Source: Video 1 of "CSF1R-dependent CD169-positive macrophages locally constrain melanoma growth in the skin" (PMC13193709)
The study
The authors study macrophage subsets in mouse skin and their role in melanoma, using an antibody that blocks CSF1R, a receptor that supports macrophage survival.

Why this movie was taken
To watch myeloid cells and tumour cells in living, anaesthetised mice one day after amelanotic B16-F10 melanoma cells were injected under the skin. Lysm-Cre Kikume reporter mice received isotype control or anti-CSF1R antibody 3 days and 1 day before the tumour cells. Two-photon imaging was done through a skin flap. Magenta: mCherry tumour cells. Blue: second harmonic signal (SHG). Kikume labels LYZM-lineage cells; a trained classifier with manual correction split them by shape and motion into macrophages (green) and neutrophils/monocytes (orange). Sections play one after another: A and B isotype, C and D anti-CSF1R; A is a time series and D a zoomed one. Frames were taken about every 50-60 s for about 30 min; a clock is printed. Scale bar 100 µm in A, 30 µm in D.

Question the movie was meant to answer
How do macrophages behave around melanoma cells on day 1, and does this differ between the two antibody treatments?

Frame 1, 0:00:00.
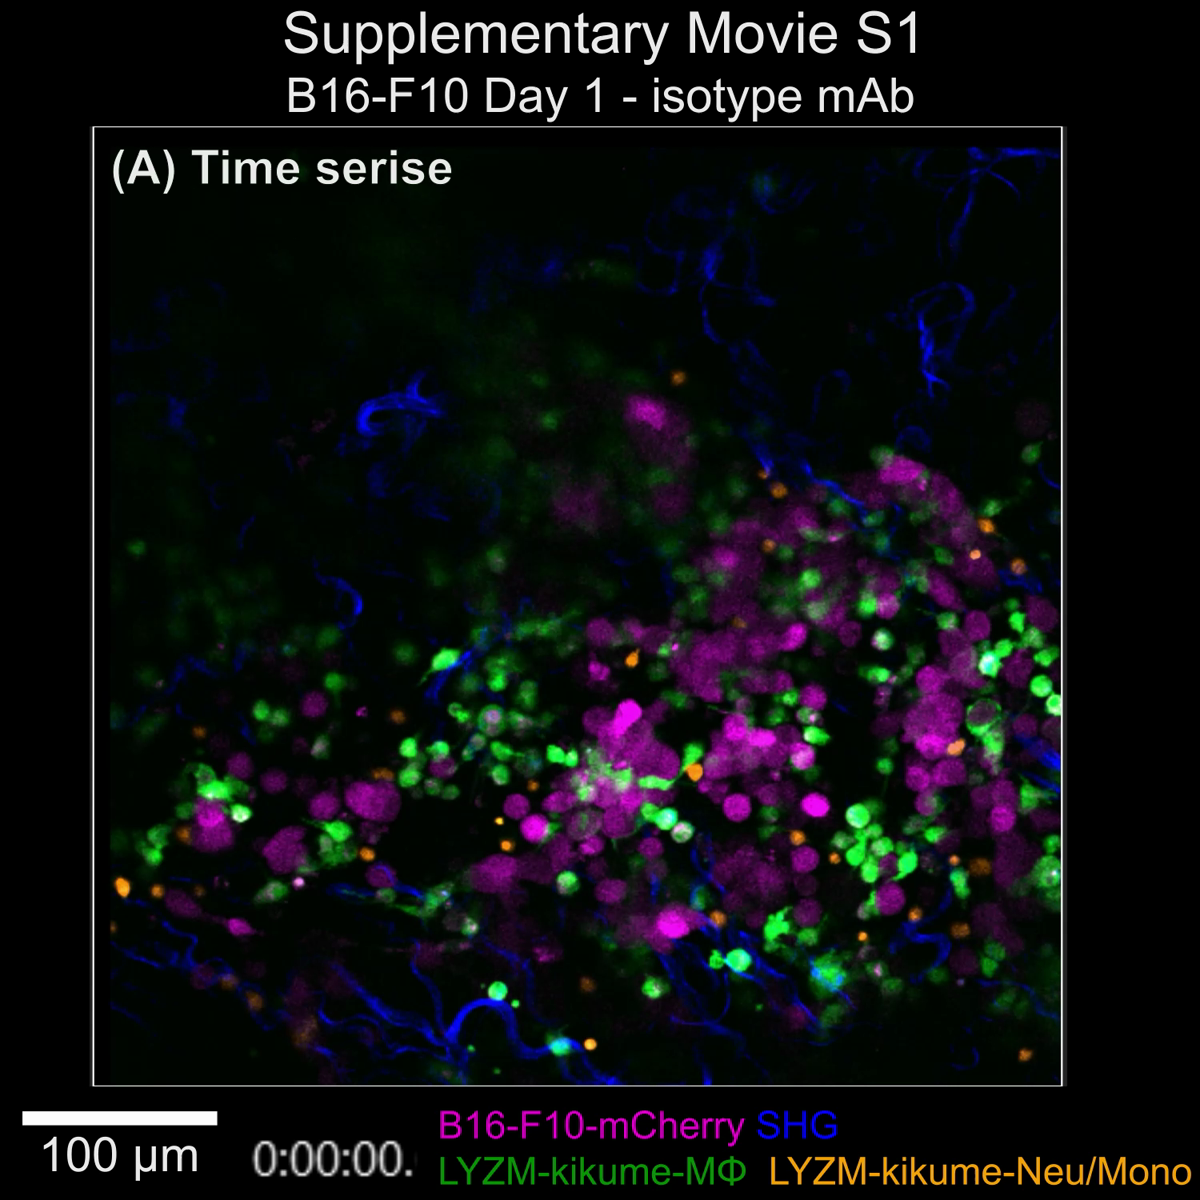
One day after injection, the melanoma cells form a loose graft in the skin, and host myeloid cells have already mixed in among them. B16-F10 cells carrying mCherry sit as rounded single cells and packed clumps, bordered by wavy collagen fibres that give the SHG signal. Few have the stretched shape of cells spreading along matrix, so most are probably still settling in.

LysM-Cre switches on Kikume in macrophages, monocytes and neutrophils alike; the classifier separates them by shape and motion, so these identities are not molecular. Cells classed as macrophages are abundant, many rounded and some with short processes, and they gather in clusters between and against tumour cells. A few enclose mCherry signal within a Kikume rim, which could be engulfed tumour material or simply overlap in depth. The smaller neutrophils/monocytes are sparser and scattered, many near the graft's edges.

In skin, macrophages clear debris and dying cells, and many depend on CSF1R signalling to survive. This mouse received isotype antibody, so that signalling should be intact, making this the baseline for the anti-CSF1R mice. One frame cannot separate resident from newly recruited macrophages; the time series can test whether they patrol, hold contact with tumour cells or take them up.

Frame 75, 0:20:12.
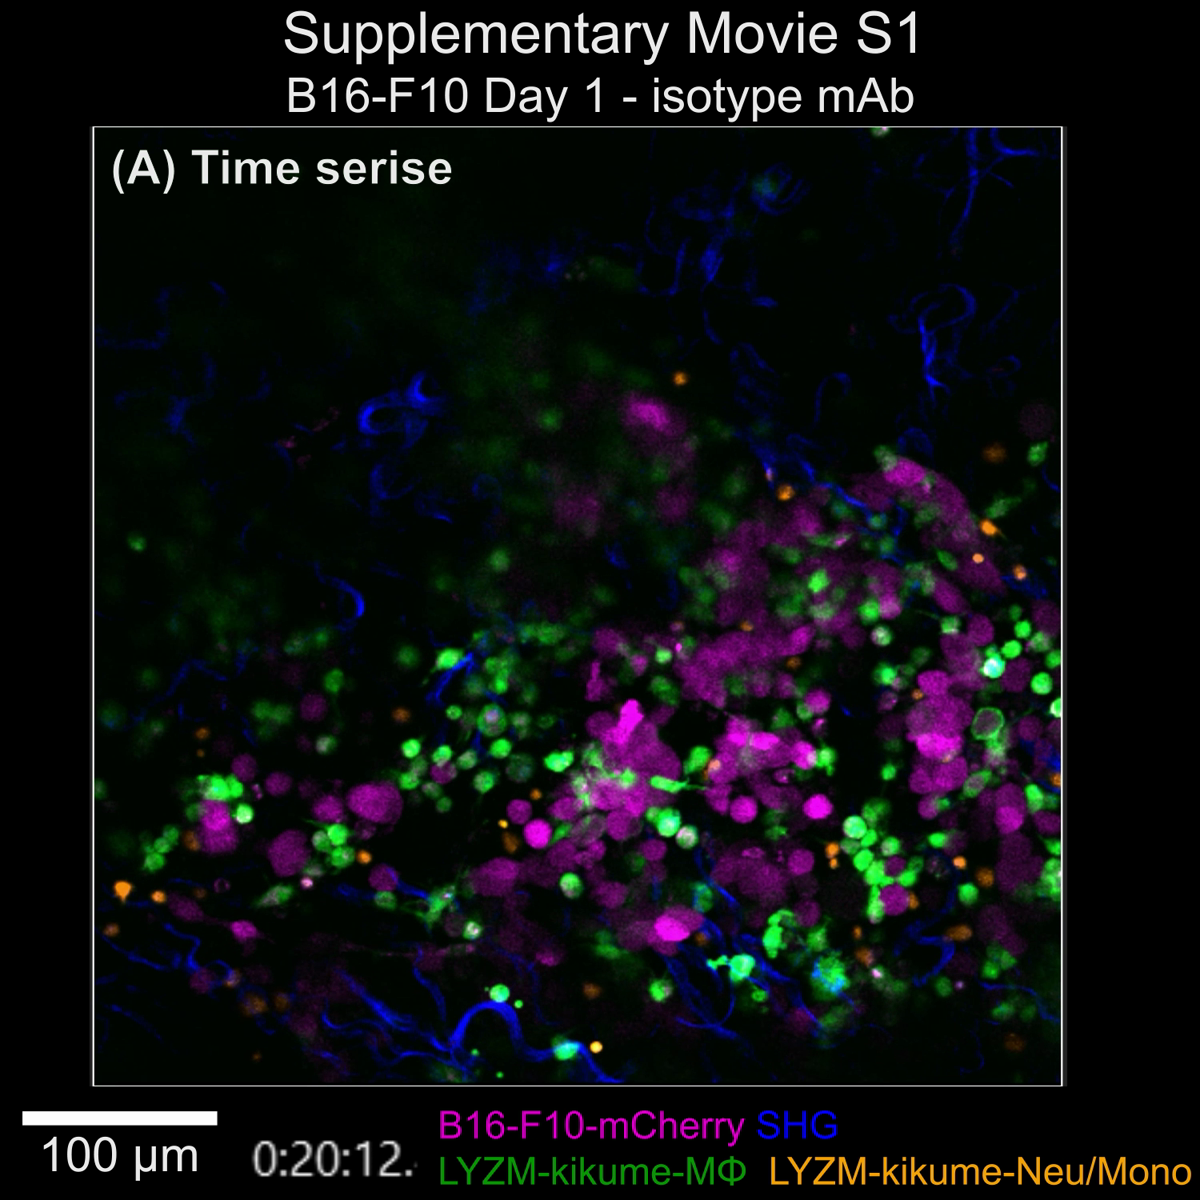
Over 20 minutes the macrophages mostly hold their posts among the melanoma cells and work with their processes, rather than migrating through the graft. The main clusters persist beside the same tumour clumps. In the central clump, an elongated macrophage sends a thin process toward the neighbouring clump, which suggests local probing by actin-driven protrusion. On that neighbouring clump, a macrophage slides about 10 µm around one tumour cell between roughly 6 and 11 minutes without losing contact. Near the collagen, another extends a new bulb-tipped process from about 8 minutes.

The cells classed as neutrophils/monocytes are more changeable: some shift beside the central clump, and others appear next to a macrophage cluster. That fits faster amoeboid crawling, although the plane moves in depth, so some could have come into focus rather than arrived.

One macrophage at the graft's flank shows a Kikume rim around a dim interior about as wide as a tumour cell. The rim is present at the start, is lost between about 2 and 7 minutes while collagen sharpens, and then returns. One enduring structure seen at changing depths would explain this, making it a candidate for engulfed material or a large vacuole, but uptake itself was not seen. The tumour cells stay largely rounded and in place, with no clear invasion.

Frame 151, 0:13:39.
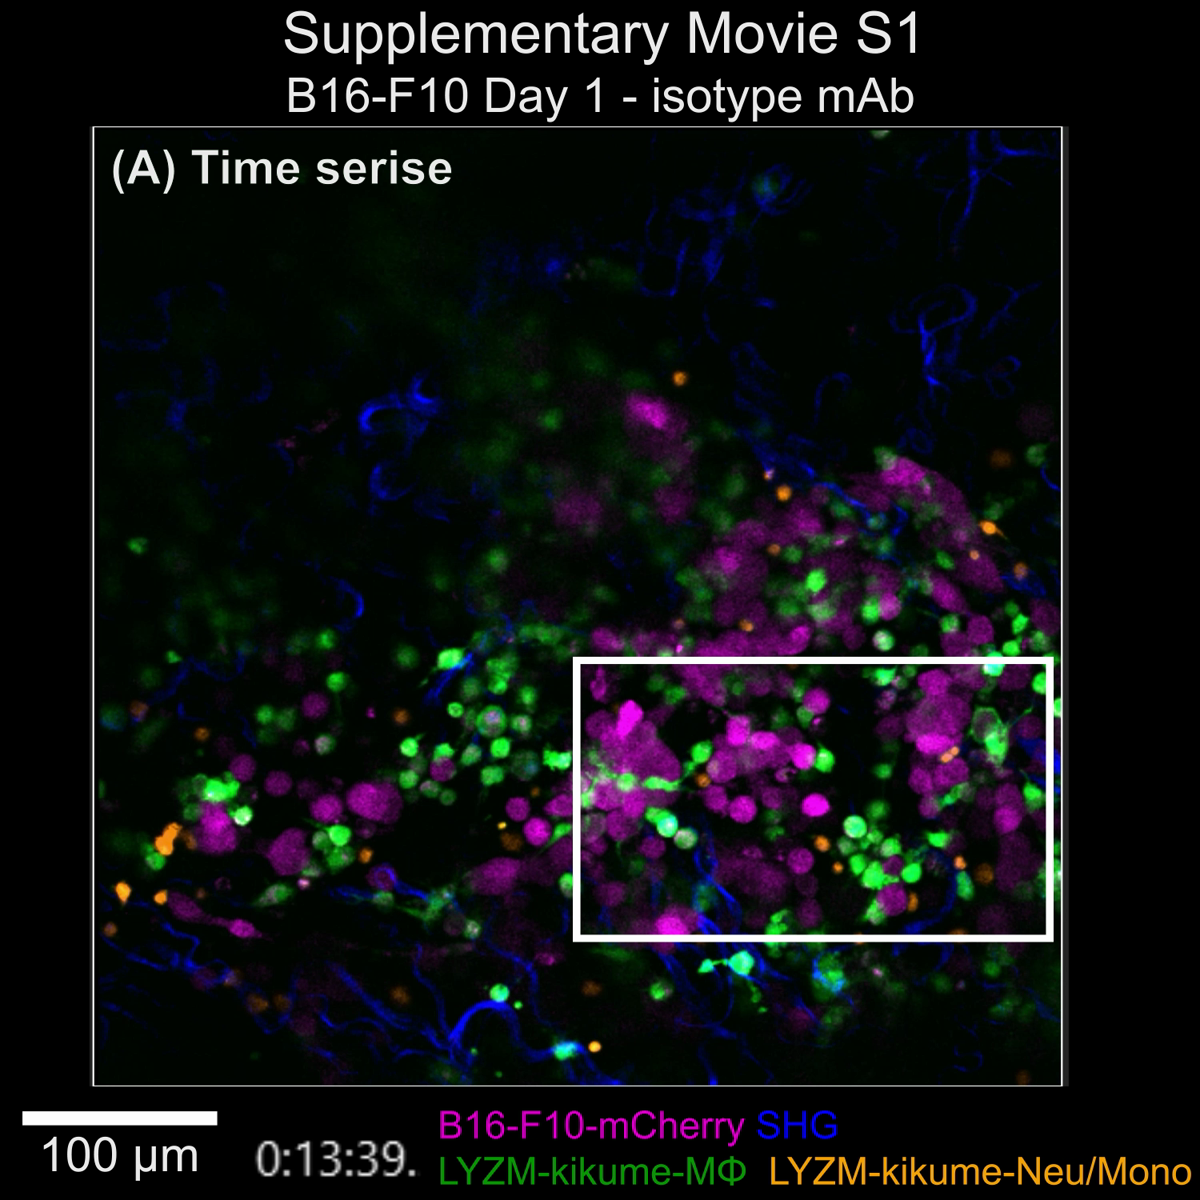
The recording restarts here with a box around the central graft, so this is a second look at the same half hour, at an earlier time than the last note, and not a later response. Within the box, macrophages again stay anchored to the same melanoma clumps while reshaping. The elongated macrophage in the central clump points its process toward the neighbouring clump by about 10 minutes and still does at 13:39, supporting sustained local probing.

The hollow macrophage at the flank again shows its rim at the start, looks lobed and more filled at 2–7 minutes, then shows the rim once more. Nearby collagen sharpens and fades over the same minutes, so the plane is cutting one cell at different depths, and engulfment remains unproven.

A neutrophil/monocyte lies beside the flank tumour clump from the start, dims at about 12 minutes as collagen fades, and is back at 13:39, so it has probably stayed there. The larger irregular one at the far macrophage cluster is probably not an arrival: the same body carries the macrophage label at 12:33 and the neutrophil/monocyte label at 13:39, as part of it already did at 6–10 minutes. The classifier seems to waver on a cell that hardly moves.

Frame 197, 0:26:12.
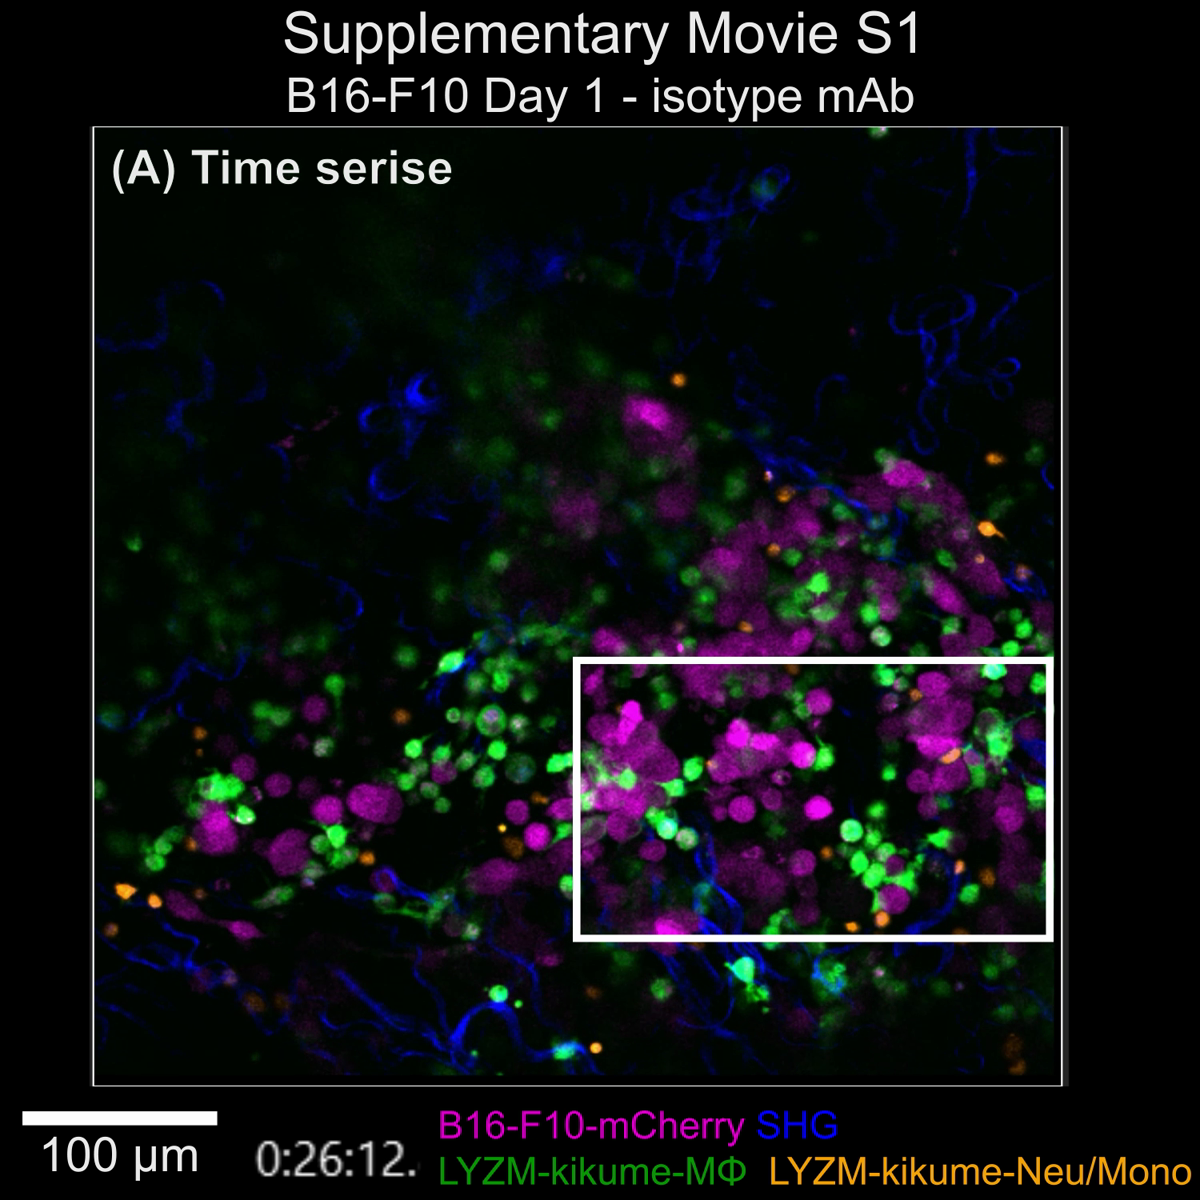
The macrophages mostly remodel their processes in place: contacts around the melanoma clumps come and go within minutes while most cell bodies stay put. The elongated macrophage in the central clump still extends a thin process toward the neighbouring clump around 22 minutes, but by 26:12 that process is all but gone and a compact cell lies closer to the rounded macrophages beside it. Near the collagen just outside the box, another macrophage loses its long side process over the last few minutes and now points a different way. This probably reflects actin protrusions extending and retracting as the cells sample their surroundings.

One macrophage under the flank tumour clump does travel. Between about 17 and 25 minutes it squeezes up toward the hollow macrophage, carrying at its front a dim mCherry body that advances about 15 µm past nearly stationary tumour cells. Ingested tumour material would fit, because the body moves with the cell.

The hollow macrophage keeps its rim without visibly closing in or emptying, so no uptake is shown there.

Neutrophils/monocytes change position more, with two now at the edge of the boxed macrophage cluster. The one beside the flank tumour clump is still there, fading and returning with focus.

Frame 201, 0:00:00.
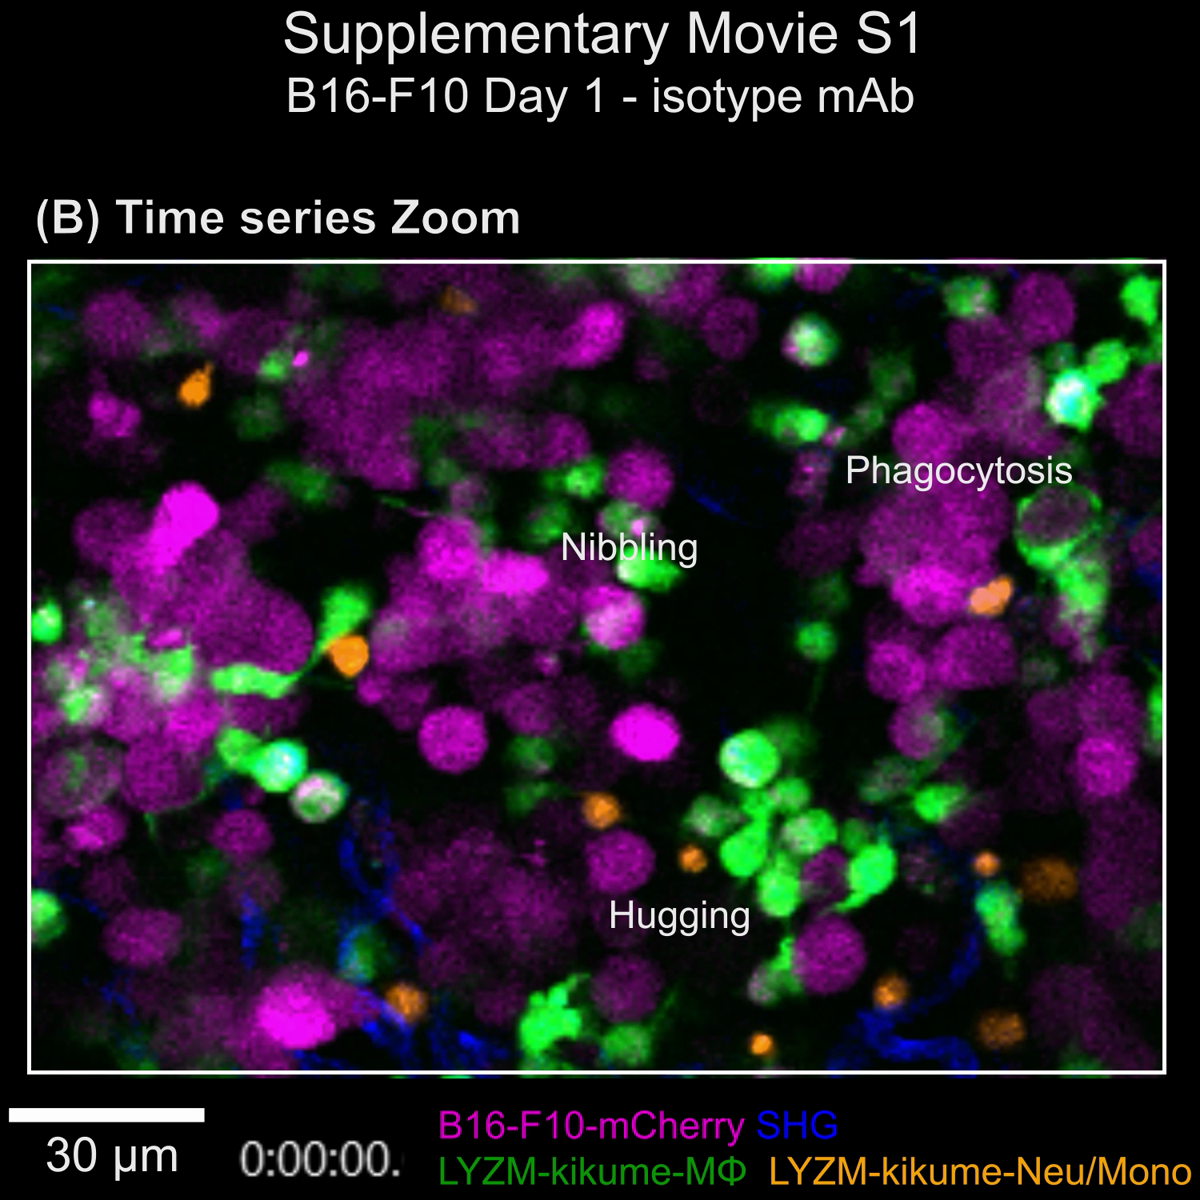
Macrophages contact the melanoma cells in at least three ways, which the authors name on this zoom of the boxed graft. The clock restarts, so this is the same isotype tissue enlarged, not a later response.

At "Phagocytosis", the flank macrophage already forms a thin Kikume rim around a tumour-cell-sized body with dim mCherry. That favours engulfed tumour material over the empty vacuole I considered, although uptake must predate this frame and dimness could reflect degradation, a dying cell or depth.

At "Nibbling", two macrophages touch tumour cells. A small bright mCherry spot lies at the edge of the upper one; the lower, brighter one sits on a rounded tumour cell and holds its own pale spot of mixed signal. Either could be trogocytosis, in which a phagocyte takes part of a living cell without engulfing the whole [PMC8616307], or scavenged debris.

At "Hugging", clustered macrophages curve around a tumour cell without enclosing it, a grouping also present at 26:12. Such prolonged contact could be restraining, supportive or merely adhesive.

Sizes need care here: the zoom's scale bar makes lengths about 0.7 of what the wider view gives for the same cells.

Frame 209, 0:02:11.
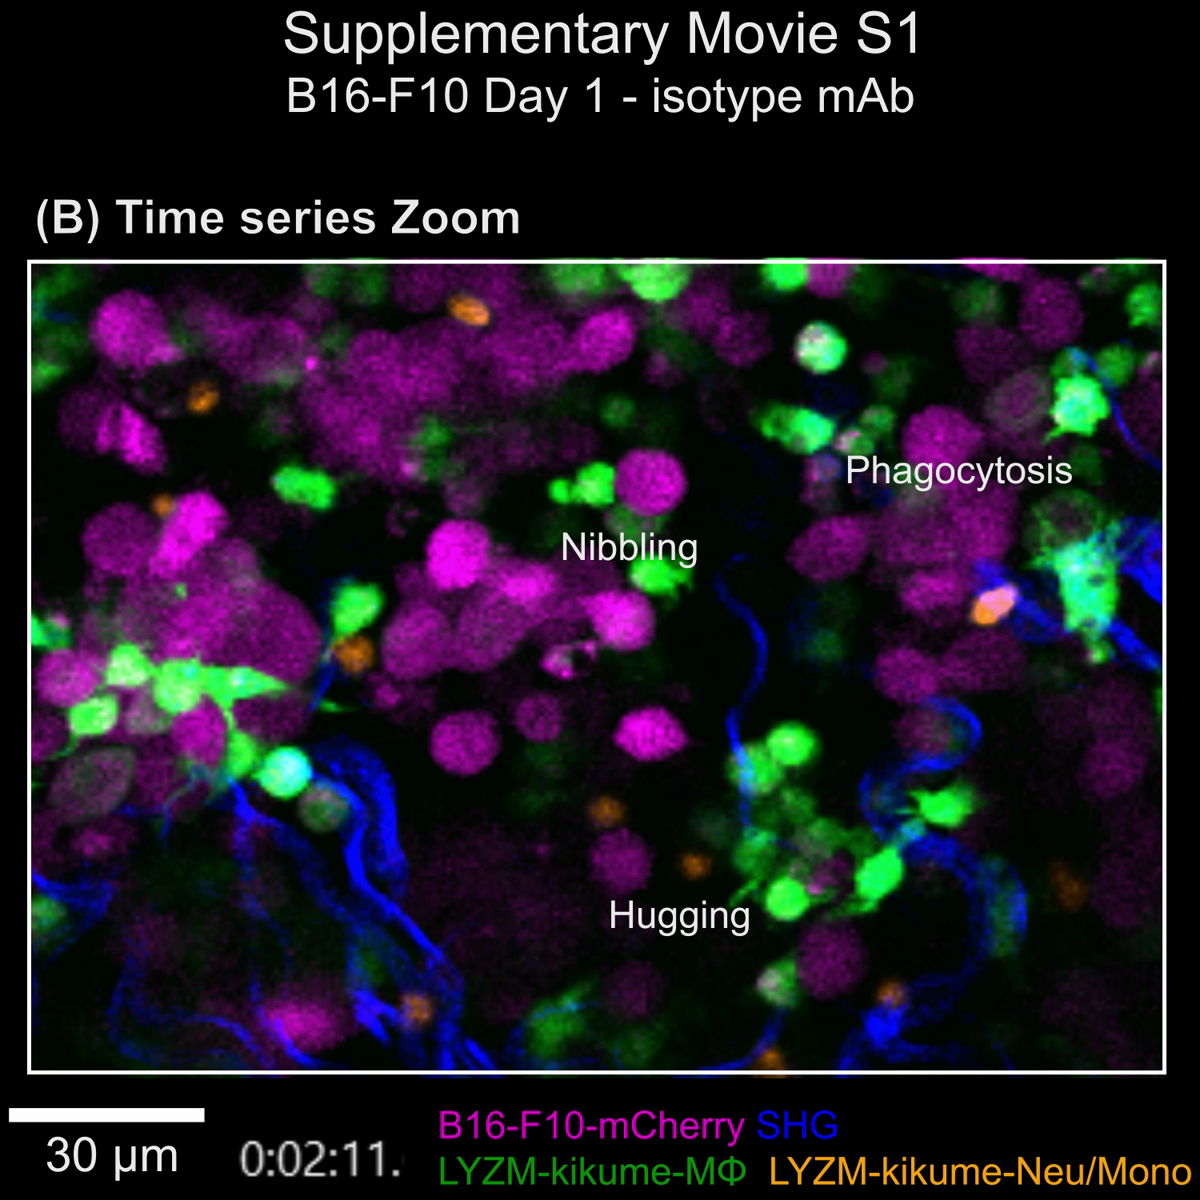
The graft probably changes little over these two minutes. The plane moves in depth, and that exposes how the macrophages sit between melanoma cells and the surrounding matrix. Collagen fibres sharpen across the field while many tumour cells and neutrophils/monocytes dim in place. Beside the fibres, macrophages now show spiky outlines and pointed processes, probably adhesive protrusions gripping collagen or neighbouring cells.

The "Phagocytosis" macrophage now shows a bright, lobed body against collagen, while its rim fades to fine strands, so the lobed part and the rim lie at different depths of one cell.

At "Nibbling", the bright mCherry spot fades together with the upper macrophage that bears it, so depth explains its loss better than digestion. The lower macrophage stays on its tumour cell. The "Hugging" macrophages still surround their tumour cell, supporting sustained contact. Most visible neutrophils/monocytes keep their positions, so they are not all crawling quickly.

